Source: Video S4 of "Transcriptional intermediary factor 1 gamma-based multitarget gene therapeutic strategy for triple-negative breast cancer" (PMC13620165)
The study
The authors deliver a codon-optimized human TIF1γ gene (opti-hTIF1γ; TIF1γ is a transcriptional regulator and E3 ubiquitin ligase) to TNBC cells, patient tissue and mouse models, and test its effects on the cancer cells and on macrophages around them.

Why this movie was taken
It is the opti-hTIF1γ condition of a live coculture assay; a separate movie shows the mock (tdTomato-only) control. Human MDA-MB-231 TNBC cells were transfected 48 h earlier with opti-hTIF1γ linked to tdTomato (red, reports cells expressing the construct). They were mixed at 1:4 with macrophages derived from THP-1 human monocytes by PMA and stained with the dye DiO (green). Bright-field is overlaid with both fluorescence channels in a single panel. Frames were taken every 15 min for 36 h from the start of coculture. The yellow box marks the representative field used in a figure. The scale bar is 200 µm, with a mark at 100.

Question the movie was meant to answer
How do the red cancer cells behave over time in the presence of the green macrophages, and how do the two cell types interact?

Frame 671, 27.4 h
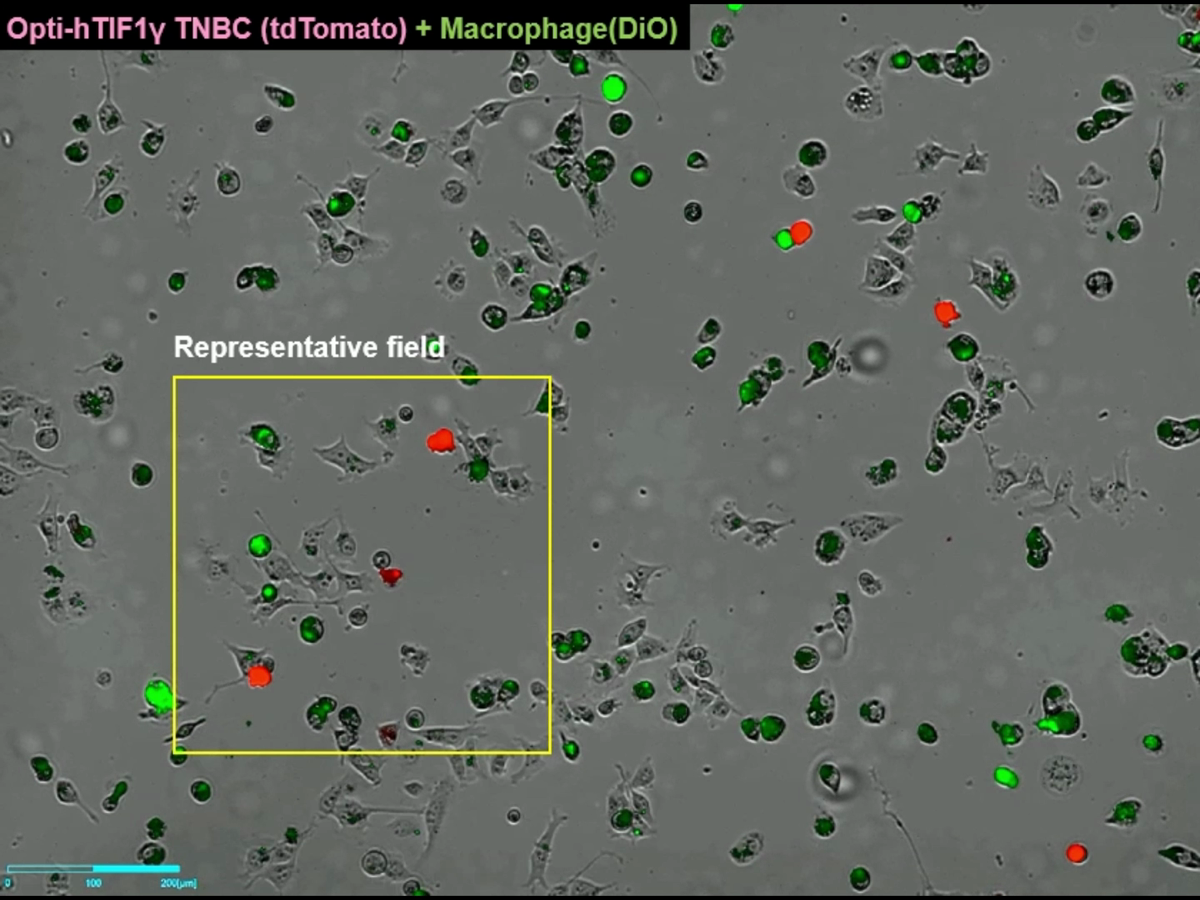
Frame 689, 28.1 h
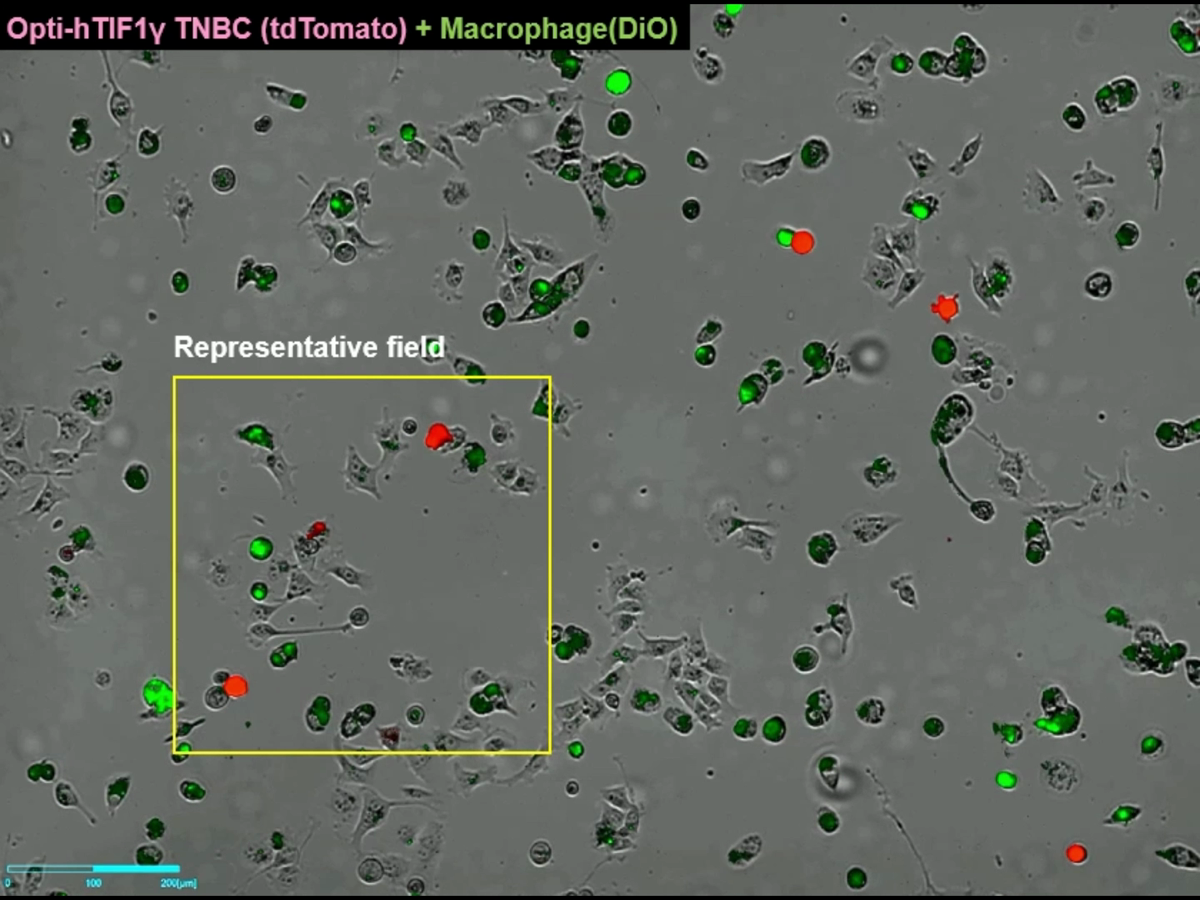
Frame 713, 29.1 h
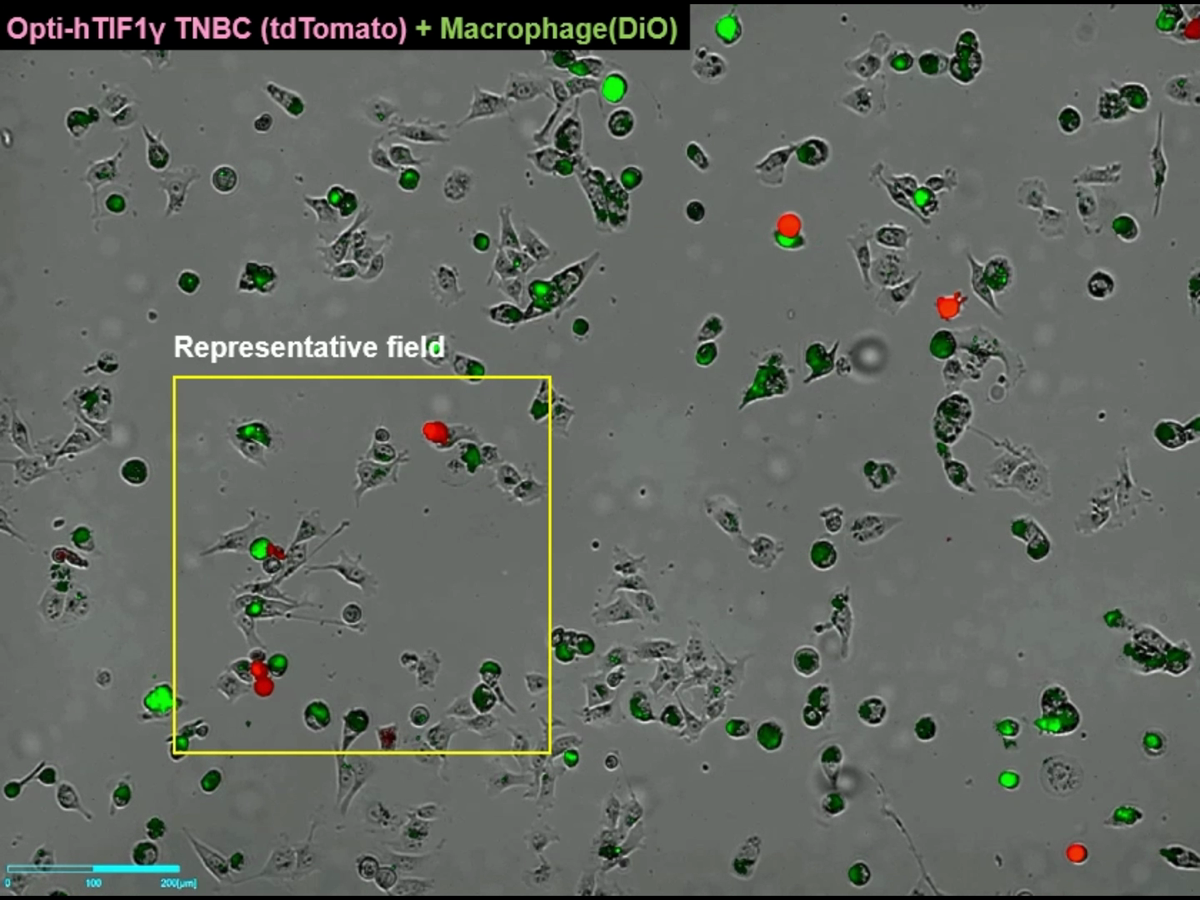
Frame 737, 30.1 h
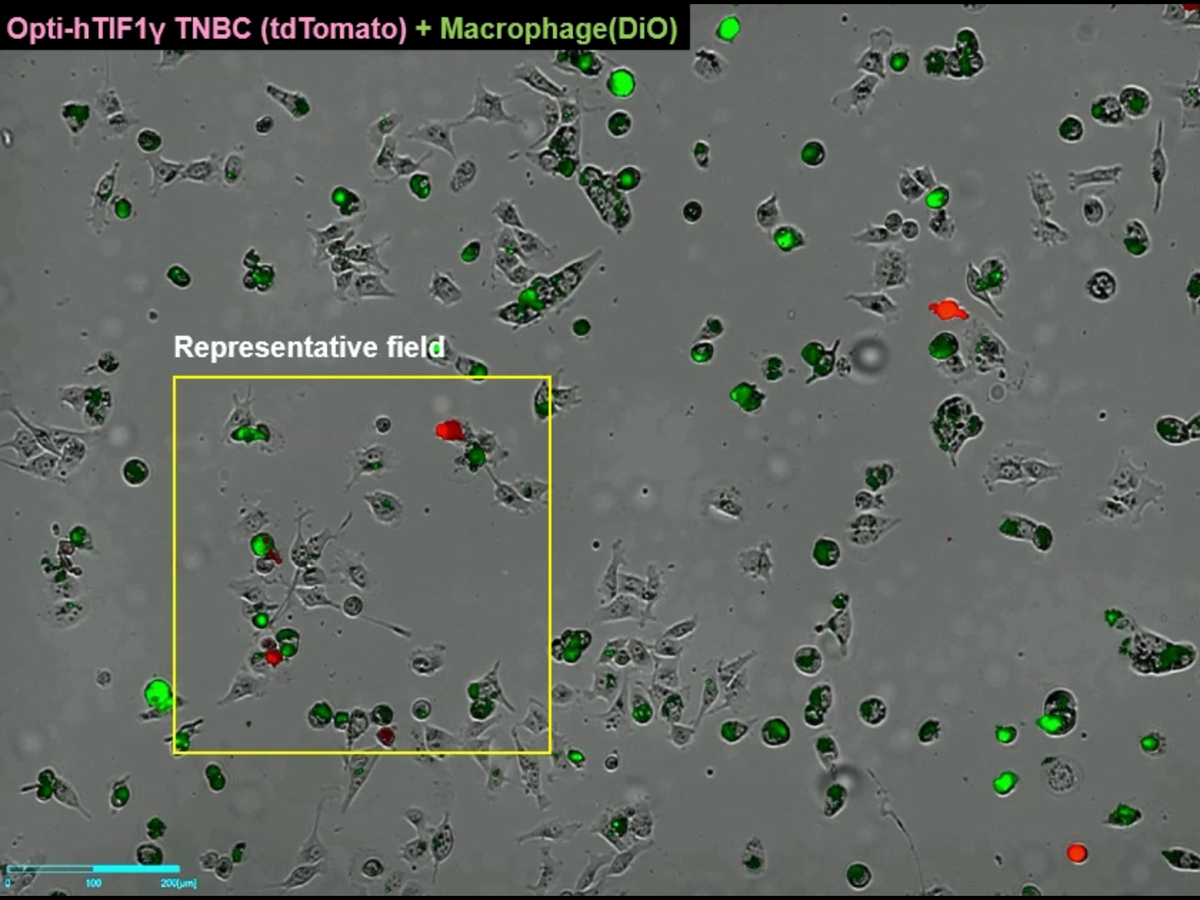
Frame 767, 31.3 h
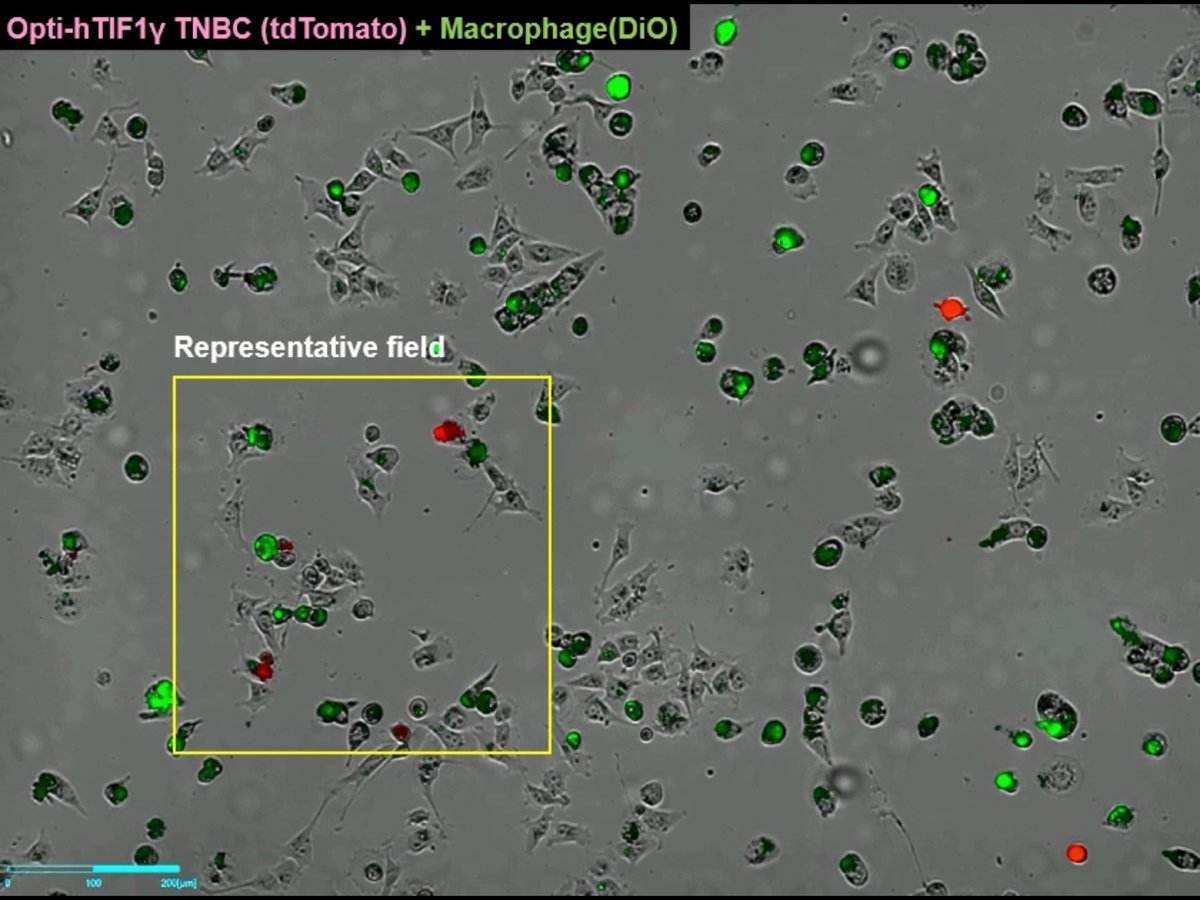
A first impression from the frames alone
Apparent corpse delivery: unlabelled cells carry a dying cancer cell to a DiO-positive cell that then takes it up. The central cell dims from 26.8 h. An unlabelled spread cell and the small partner then move with the remnant well over 100 µm into the cluster by 29.1 h, where it meets a nearly stationary round DiO-positive cell. It stays attached about 3 h, slides into that cell's outline at 31.8-32.6 h and disappears by about 33.5 h. The cells that move the corpse are not the cell that seems to ingest it. If the carriers are untransfected cancer cells, cancer cells would be collecting corpses for macrophages; if they are unstained macrophages, it is a hand-over between phagocytes. Carrier identity and true enclosure are not shown, and chance towing into the nearest cell is possible.

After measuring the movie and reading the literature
Cells drag a dying cell to a macrophage
In one event, unlabelled cells, probably untransfected cancer cells, pulled a dying red cancer cell about 150 µm until it met a stationary green macrophage-labelled cell where its last red signal vanished; the pulling also happens without macrophages and showed no aim toward them, and whether the remnant was eaten is not settled.

One red cell in the representative field stayed in place beside a small round unlabelled partner from about 9 to 27 h. Unlabelled spread cells then reached it. Its red signal fell from 81,042 to 28,576 units in 45 min, and the shrunken remnant and partner were carried 156 µm net in 2.5 h, with one 66 µm jump between images. This was the longest of 30 red tracks. They stopped against a round DiO cell that had hardly moved.

That sequence is seen, in one event. The first reader missed a reversal: red overlapped the DiO cell at 29.4-29.9 h, came out by 30.4 h, then slid around inside its outline at 31.8-33.3 h and vanished.

Uptake is untested and only slightly favoured. There is no depth information and the overlay almost never shows two colours together. About 94% of the red was lost before the final entry. A neighbouring red lobe faded to nothing outside any DiO outline, and red tracks also fade and end in the movie without macrophages, though some of those may be tracking losses. Vanishing red is therefore not proof of eating.

The carriers are probably cancer cells. In the macrophage-free movie, one unlabelled cell carried a round red cell about 100 µm and divided with it attached. In the coculture, one green-spotted cell of the cluster rounded up and split in two, so green spots do not make a cell a macrophage. The carriers of this remnant were not themselves traced through a division.

Purposeful delivery is not supported. Moving red objects had mean cosines to the nearest DiO object of -0.18 ± 0.19 (13 moves) and 0.13 ± 0.08 (81 moves, a slight lean toward them). Random straight paths of this length hit a DiO object 10-17% of the time. In the mock coculture one red cell was carried 122 µm to a DiO cell, touched it, moved off and persisted. The partner delivered here was not consumed.

The best account is non-directed towing that happened to end at a macrophage-labelled cell, with possible uptake of a mostly lysed remnant. The paper reports death or engulfment in this field; the passages read do not mention transport, and its figure images could not be opened. The nearest paper opened shows astrocytes and a neuron dragging dead cells in culture; epithelial cells push corpses in zebrafish. What is left as new is the setting, on one full event.

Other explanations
1. Directed delivery by cancer cells to macrophages: about 5%. For: 1 striking track ending at a DiO cell; slight positive lean in S3. Against: no clear directional bias; towing without macrophages; in S3 1 round red cell was carried 122 µm, touched a DiO cell (frames 823-829), moved off and persisted; the partner was delivered but not eaten.
2. Carriers are unstained or dye-poor macrophages handing over a corpse: about 12%. For: faint DiO spots in some spread cells. Against: 1 green-spotted cell of the cluster divides; same morphology and behaviour as cells in S2.
3. Remnant lay on or under the DiO cell and faded or was masked: about 45% for the final step; compatible with the towing account. For: reversible overlap, fading of a neighbouring lobe without entry, fading tracks in S2, masking overlay. Against: red tracks the inside of the outline and does not re-emerge.
4. Drift, stage jump or tracking error: under 2%. Drift 1 px or less; remnant and partner move together while debris and the DiO cell stay still.
5. Self-movement or floating: about 5%. The pair stayed put from about 9 to 27 h until touched. The 66 µm step may be recoil of a stretched process or a brief detachment; 15-min sampling cannot separate these.

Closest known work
Nearest: PMC3312890 (opened by keyword): in time-lapse, astrocyte processes adhere to dead cells and gather them; a video legend describes a neuron pulling a dead cell to itself before an astrocyte collects both. Same: non-professional cells drag corpses and another cell then collects them. Differs: neural culture, astrocyte collector, no cancer cells, no macrophage recipient.
PMC13522565 (opened by keyword): zebrafish epithelial arms push apoptotic targets, driving movement and dispersal. Same: corpses moved mechanically by non-professional cells. Differs: pushing, in embryos.
PMC6695441 (opened by keyword): non-professional phagocytosis in 21 normal lines, cancer-cell engulfment discussed. Differs: uptake, not transport.
PMC3728300 (abstract only): CD14 confers apoptotic-cell tethering on non-myeloid cells. PMC7612538 (abstract only): live tracking of macrophage corpse clearance in Drosophila.
Left as new: cancer-line cells towing a dying neighbour, once into contact with a DiO-labelled cell. No result of the eight searches described this, but these searches match only titles and abstracts.

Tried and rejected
Drift or spliced frames as cause. Two-colour overlap as proof of enclosure: the overlay almost never shows both colours, and edge mixing may come from video chroma compression. Disappearance of red as proof of uptake: red also fades without entry. Faint green spots as a macrophage marker: a spotted cell divides. Tracker positions from frame 809 on were discarded, since from 821 it locked onto the yellow box; thresholded pixels were used instead. Fading-track counts (9 in S4, 23 in S3, 39 in S2) include possible tracking losses; DiO distances at their ends were widely spread (5-78 µm in S4, 2-95 in S3), showing no exclusive link to DiO contact. S1 not scorable.

